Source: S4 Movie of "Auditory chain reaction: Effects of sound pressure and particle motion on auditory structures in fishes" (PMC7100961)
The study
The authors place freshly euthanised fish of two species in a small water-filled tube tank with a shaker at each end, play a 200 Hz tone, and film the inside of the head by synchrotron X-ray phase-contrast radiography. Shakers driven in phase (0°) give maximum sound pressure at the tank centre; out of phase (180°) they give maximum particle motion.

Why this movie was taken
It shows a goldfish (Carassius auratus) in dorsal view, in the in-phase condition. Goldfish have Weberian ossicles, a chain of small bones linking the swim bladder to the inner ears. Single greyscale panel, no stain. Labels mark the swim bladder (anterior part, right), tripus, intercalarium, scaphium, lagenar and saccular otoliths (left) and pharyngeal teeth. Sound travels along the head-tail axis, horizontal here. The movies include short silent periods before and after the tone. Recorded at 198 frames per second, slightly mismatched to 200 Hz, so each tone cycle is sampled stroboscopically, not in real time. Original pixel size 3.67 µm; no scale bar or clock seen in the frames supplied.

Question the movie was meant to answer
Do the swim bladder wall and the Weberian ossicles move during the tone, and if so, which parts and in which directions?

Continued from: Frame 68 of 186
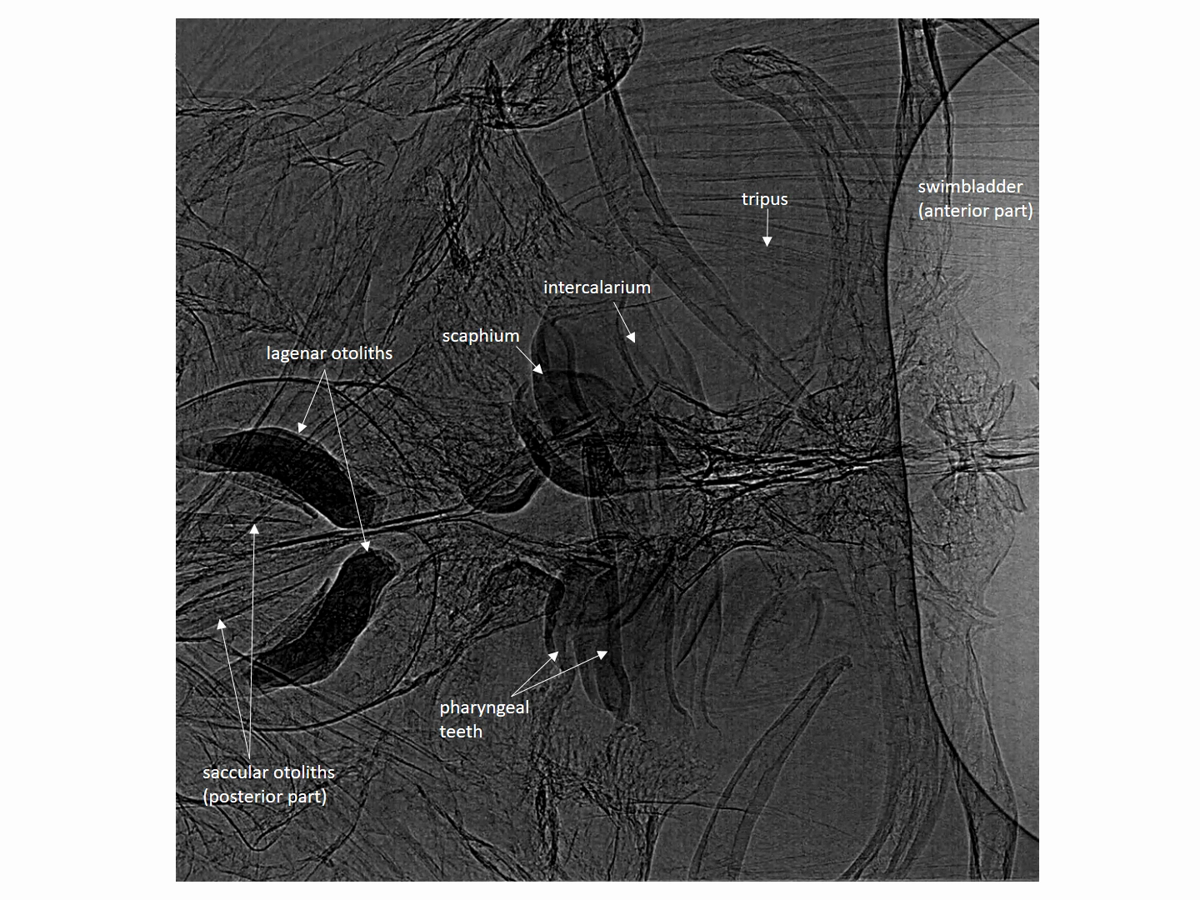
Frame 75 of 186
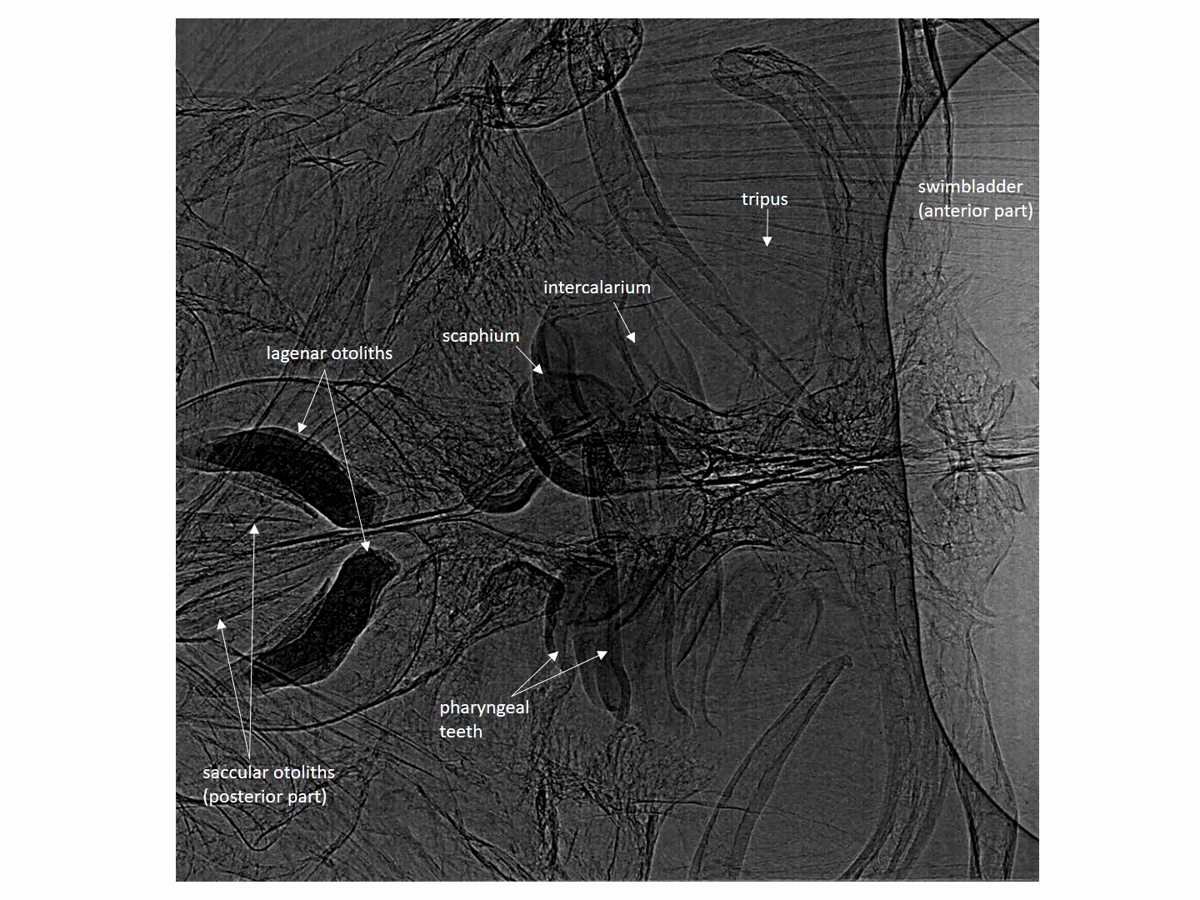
The anterior swim bladder finishes being compressed and begins to swell, most likely as pressure passes its peak. Its wall beside the tripus moves a little farther tailward to a limit near frame 71, then returns headward, ending a little ahead of where it started and near the middle of its swing. The midline crossing hardly moves, so the turn belongs to the flanks.

The ossicles make the same turn. The scaphium swings out to its farthest from the midline near frame 71, where its outline is crisp, and then comes back inward and smears as it speeds up. The intercalarium and the hind part of the tripus reverse at the same time, with no delay as long as a movie frame or two.

The inner ear end is quiet by comparison: the lagenar otoliths shift only by the small sway shared by the whole head. The motion of the scaphia is not passed visibly to the lagena, which fits a route leading to the saccules instead.

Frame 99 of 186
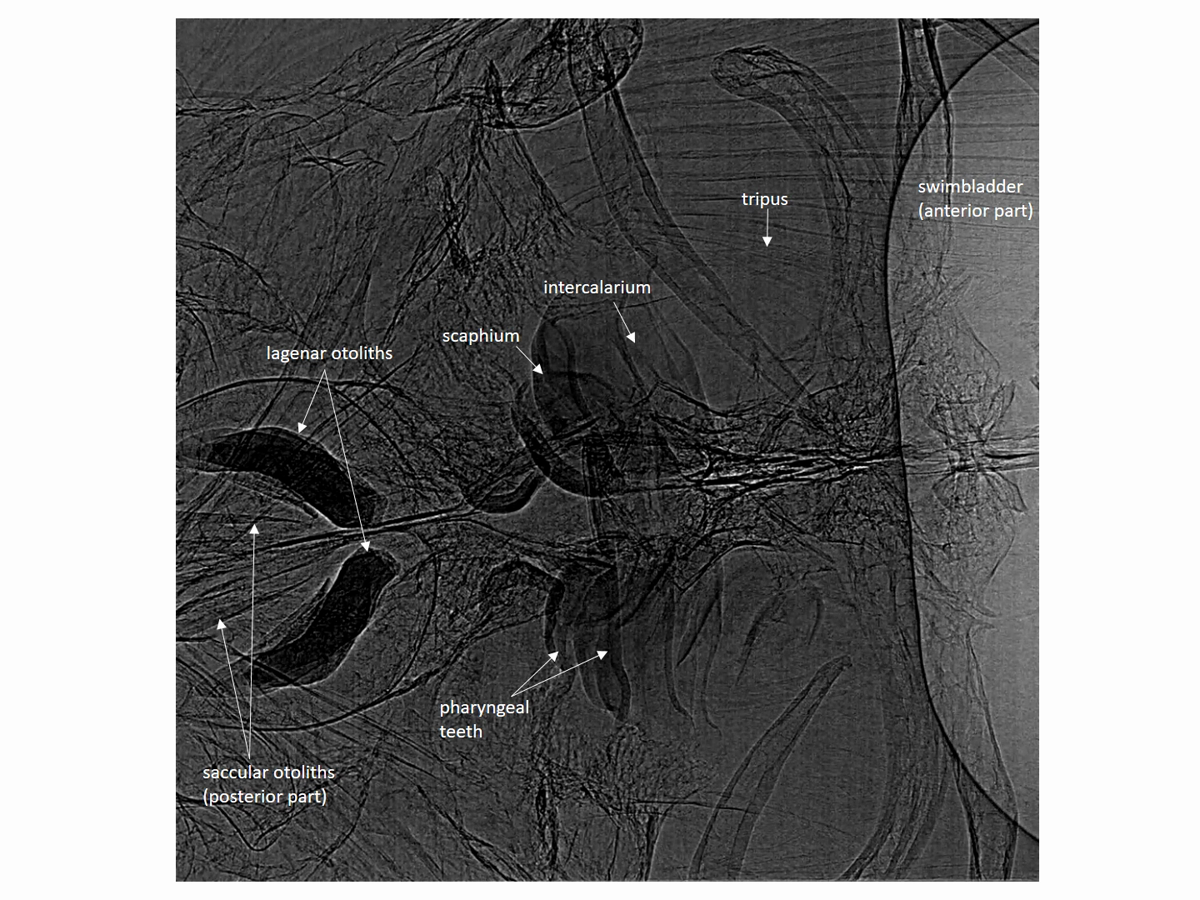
The anterior swim bladder goes through about one and a half cycles of swelling and compression, most likely tracking the tone's falling and rising pressure. Its wall beside the tripus is headward near frame 79, tailward from about 85 to 88, headward again near 94, and most of the way tailward at 99. Each excursion spans about one wall thickness and is smooth, and the opposite flank moves with it. The midline crossing moves far less and the lagenar otoliths keep their places in the head.

Swollen states about 15 frames apart again give the apparent cycle, with no sign that the vibration is dying away.

Transmission along the chain is plain. With each swelling the scaphium swings toward the midline, the intercalarium follows, and the hind part of the tripus moves headward and away from the midline; each compression reverses all three. At frame 99 the scaphium is moving outward and its edge is smeared, while the neighbouring teeth stay clear.

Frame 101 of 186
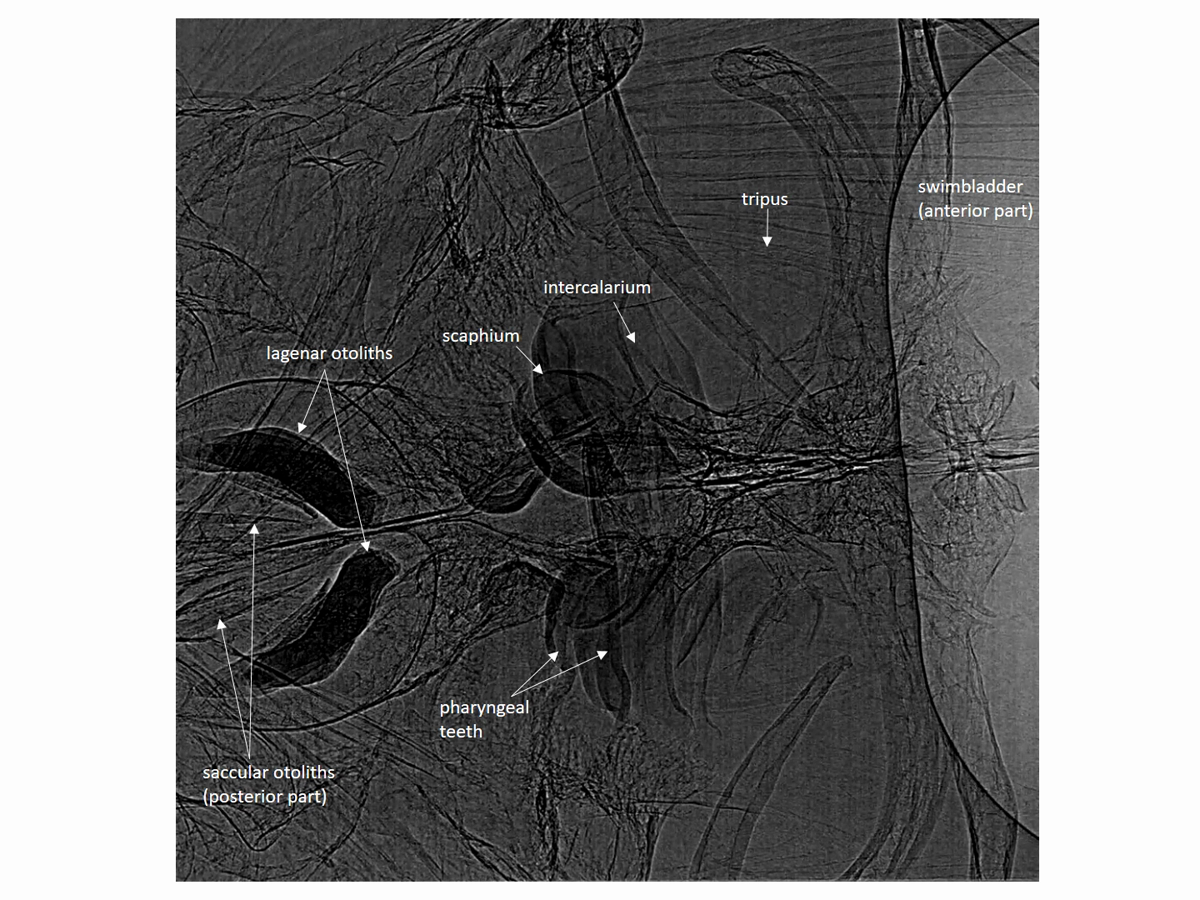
The anterior swim bladder completes its compression in these two frames, most likely as pressure nears its peak. Its front wall beside the tripus moves a further third of a wall thickness tailward, slowing as it goes, and the opposite flank draws in with it. The midline crossing and lagenar otoliths hold their places, so the gas has lost volume rather than the head having slid.

The scaphium moves the last step away from the midline, and its outline becomes crisper, as expected when a vibrating bone slows into its turning point. The hind part of the tripus also moves a little farther tailward.

Two frames are nearly 50° of a 15-frame cycle, enough to carry the wall from well short of its limit almost to it. Moving together and slowing together, bladder and ossicles behave as one coupled, passive system.

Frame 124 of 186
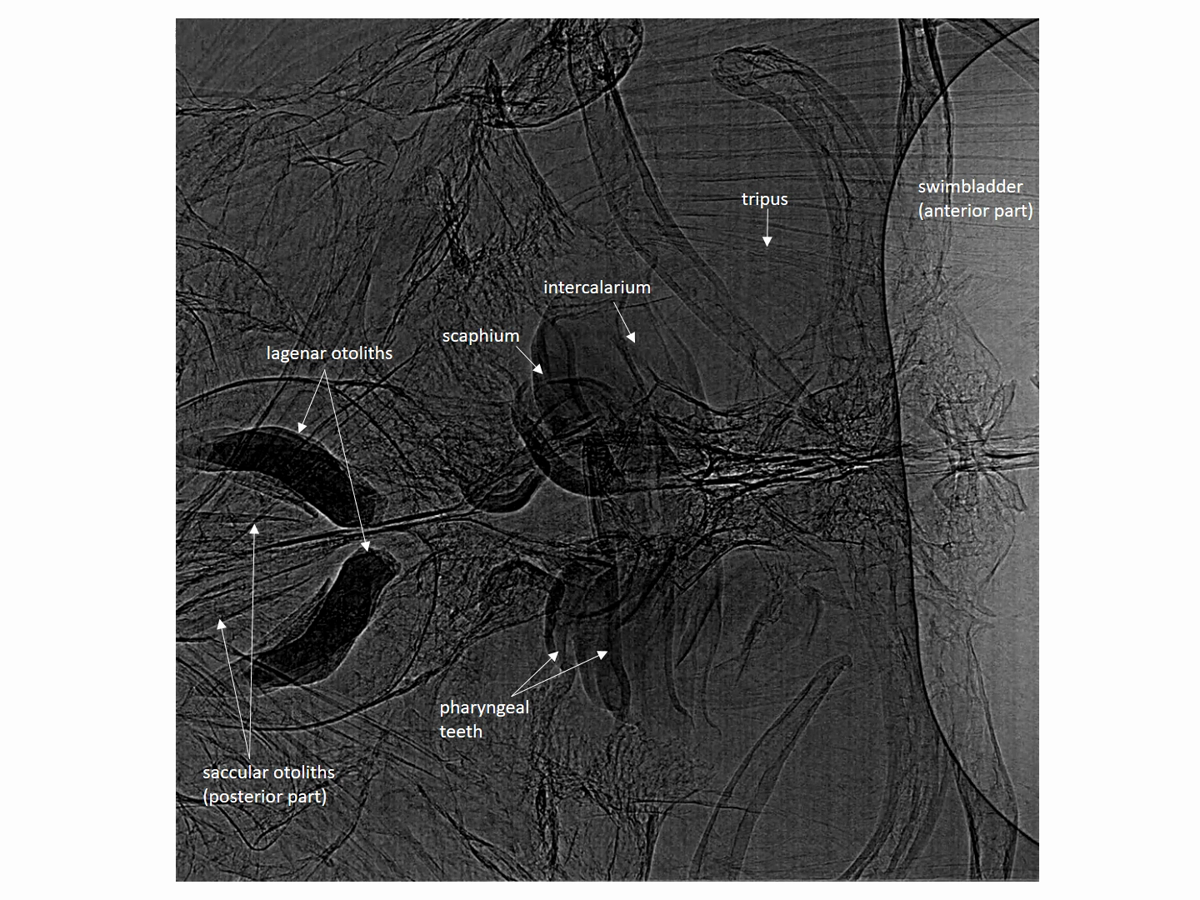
The anterior swim bladder goes through a swell, squeeze and swell, most likely as its gas follows the tone's falling and rising pressure. The wall beside the tripus leaves its drawn-in position, bulges headward by about frame 109, draws back to a tailward limit near 116 to 117, then ends bulged again, about one wall thickness ahead of its start. The opposite flank also ends farther out, while the midline crossing and lagenar otoliths nearly stay put, so the gas changed volume and the head did not slide.

The chain responds at every turn: the labelled scaphium and its counterpart on the other side both end nearer the midline, after swinging in, out and in again, while the pharyngeal teeth hold still. Mirror-image motion fits paired ossicles swung by the tripodes. The hind part of the tripus moves headward and away from the midline as the wall expands, and the intercalarium swings toward the midline.

Two swollen states 15 frames apart keep to the cycle seen since the tone began.

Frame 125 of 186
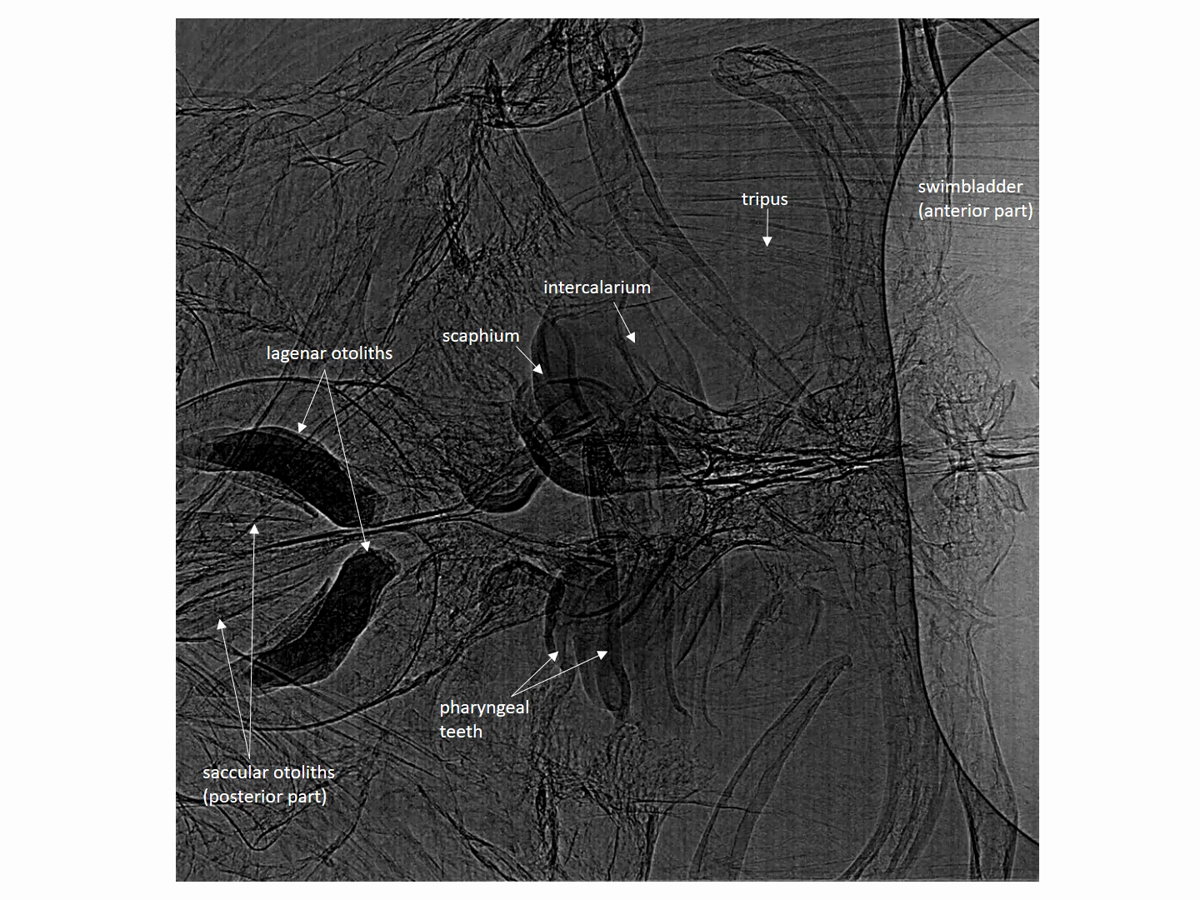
The anterior swim bladder holds the swollen state it had just reached, so its gas is probably still near the low-pressure turning point of the tone. Over this single frame its front wall beside the tripus, the opposite flank and the midline crossing against the vertebral column all keep their positions to within neighbouring-frame variation.

A pause here is what a roughly 15-frame cycle would predict. One frame would advance the phase by about 24°, and near a turning point that moves the wall by only about a tenth of its swing amplitude, too little to see. A silent bladder would also be still, but its wall would lie near the middle of the swing, not at this headward limit.

The scaphium and its counterpart stay at their innermost positions, and neither the tripus, the intercalarium nor the lagenar otoliths shift resolvably. Ossicles that hold still while the wall does are compatible with coupling, and a matching return outward as the bladder shrinks would support it further.

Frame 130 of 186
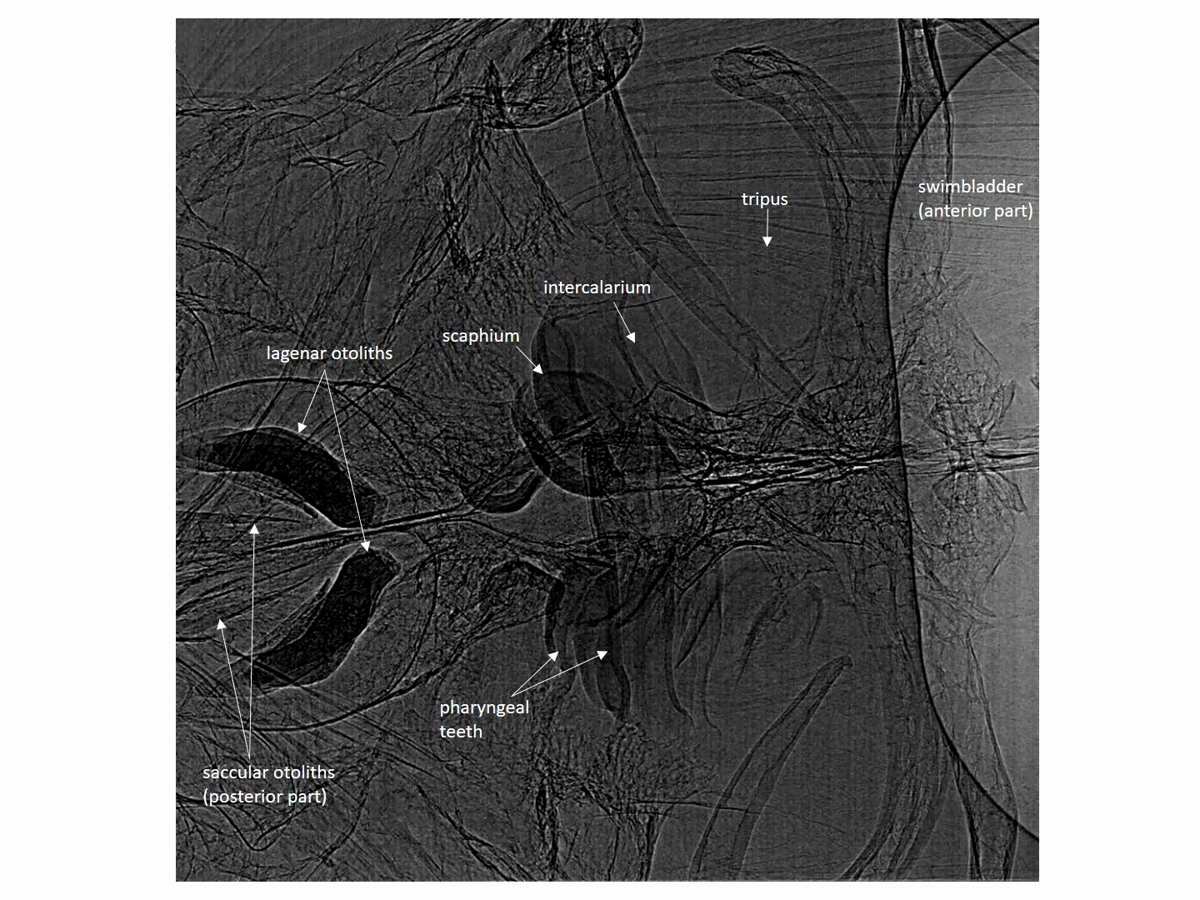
The anterior swim bladder shrinks again, most likely as rising pressure compresses its gas after the low-pressure pause. Its front wall beside the tripus draws tailward steadily, step by step, covering most of its swing and nearly one wall thickness by the end. The opposite flank draws in too, while the midline crossing and lagenar otoliths nearly stay put.

The predicted return outward appears: the labelled scaphium and its counterpart end farther from the midline, the reverse of their position during swelling, while the pharyngeal teeth hold still. The hind part of the tripus swings tailward and toward the midline over the same frames, and the intercalarium moves back with the chain. Opposite ossicle shifts with swelling and shrinkage are what coupling through the tripodes predicts.

A slow start followed by a faster, even retreat is what a smooth vibration shows when leaving its turning point, and five or six frames for most of the stroke fit a cycle of about 15.

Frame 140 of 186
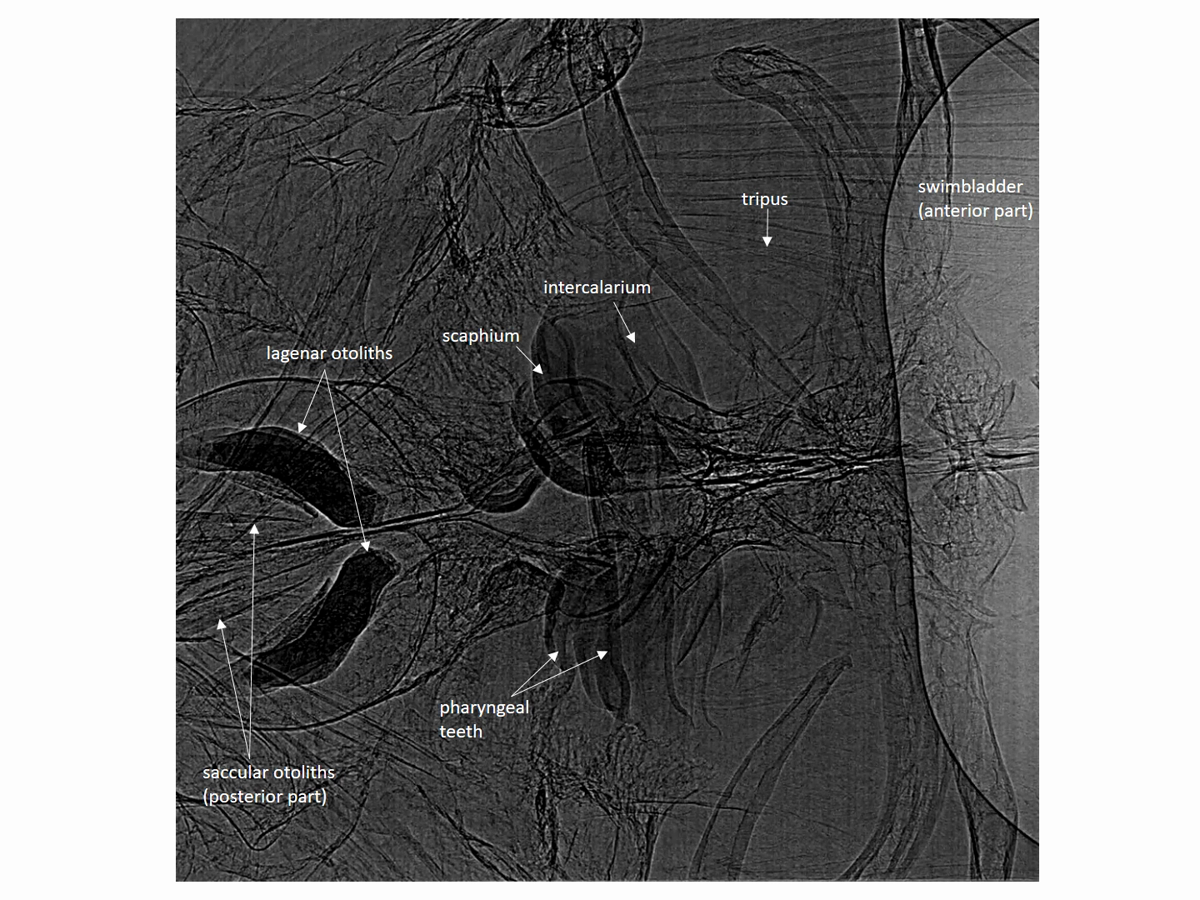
The anterior swim bladder finishes its compression and then swells fully, most likely because pressure peaks and then falls. Its front wall beside the tripus goes a little farther tailward to a limit near frames 132 to 133, then moves smoothly headward and ends at the swollen limit, nearly one wall thickness ahead of its start. The opposite flank also ends farther out, while the midline crossing and the lagenar otoliths nearly stay put, so this is again a volume change.

The ossicles follow as coupling predicts: the labelled scaphium and its mirror-image counterpart swing out to the turn and then both end clearly nearer the midline, while the pharyngeal teeth hold still. The hind part of the tripus moves headward and away from the midline with the swelling, and the intercalarium swings toward the midline with the scaphium. The repeated relation to the bladder leaves little room for chance changes in overlapping bone.

Swollen states near frames 109, 124 and 140 fit a cycle of about 15 frames; from the compressed turn, the swelling itself takes about half of one.

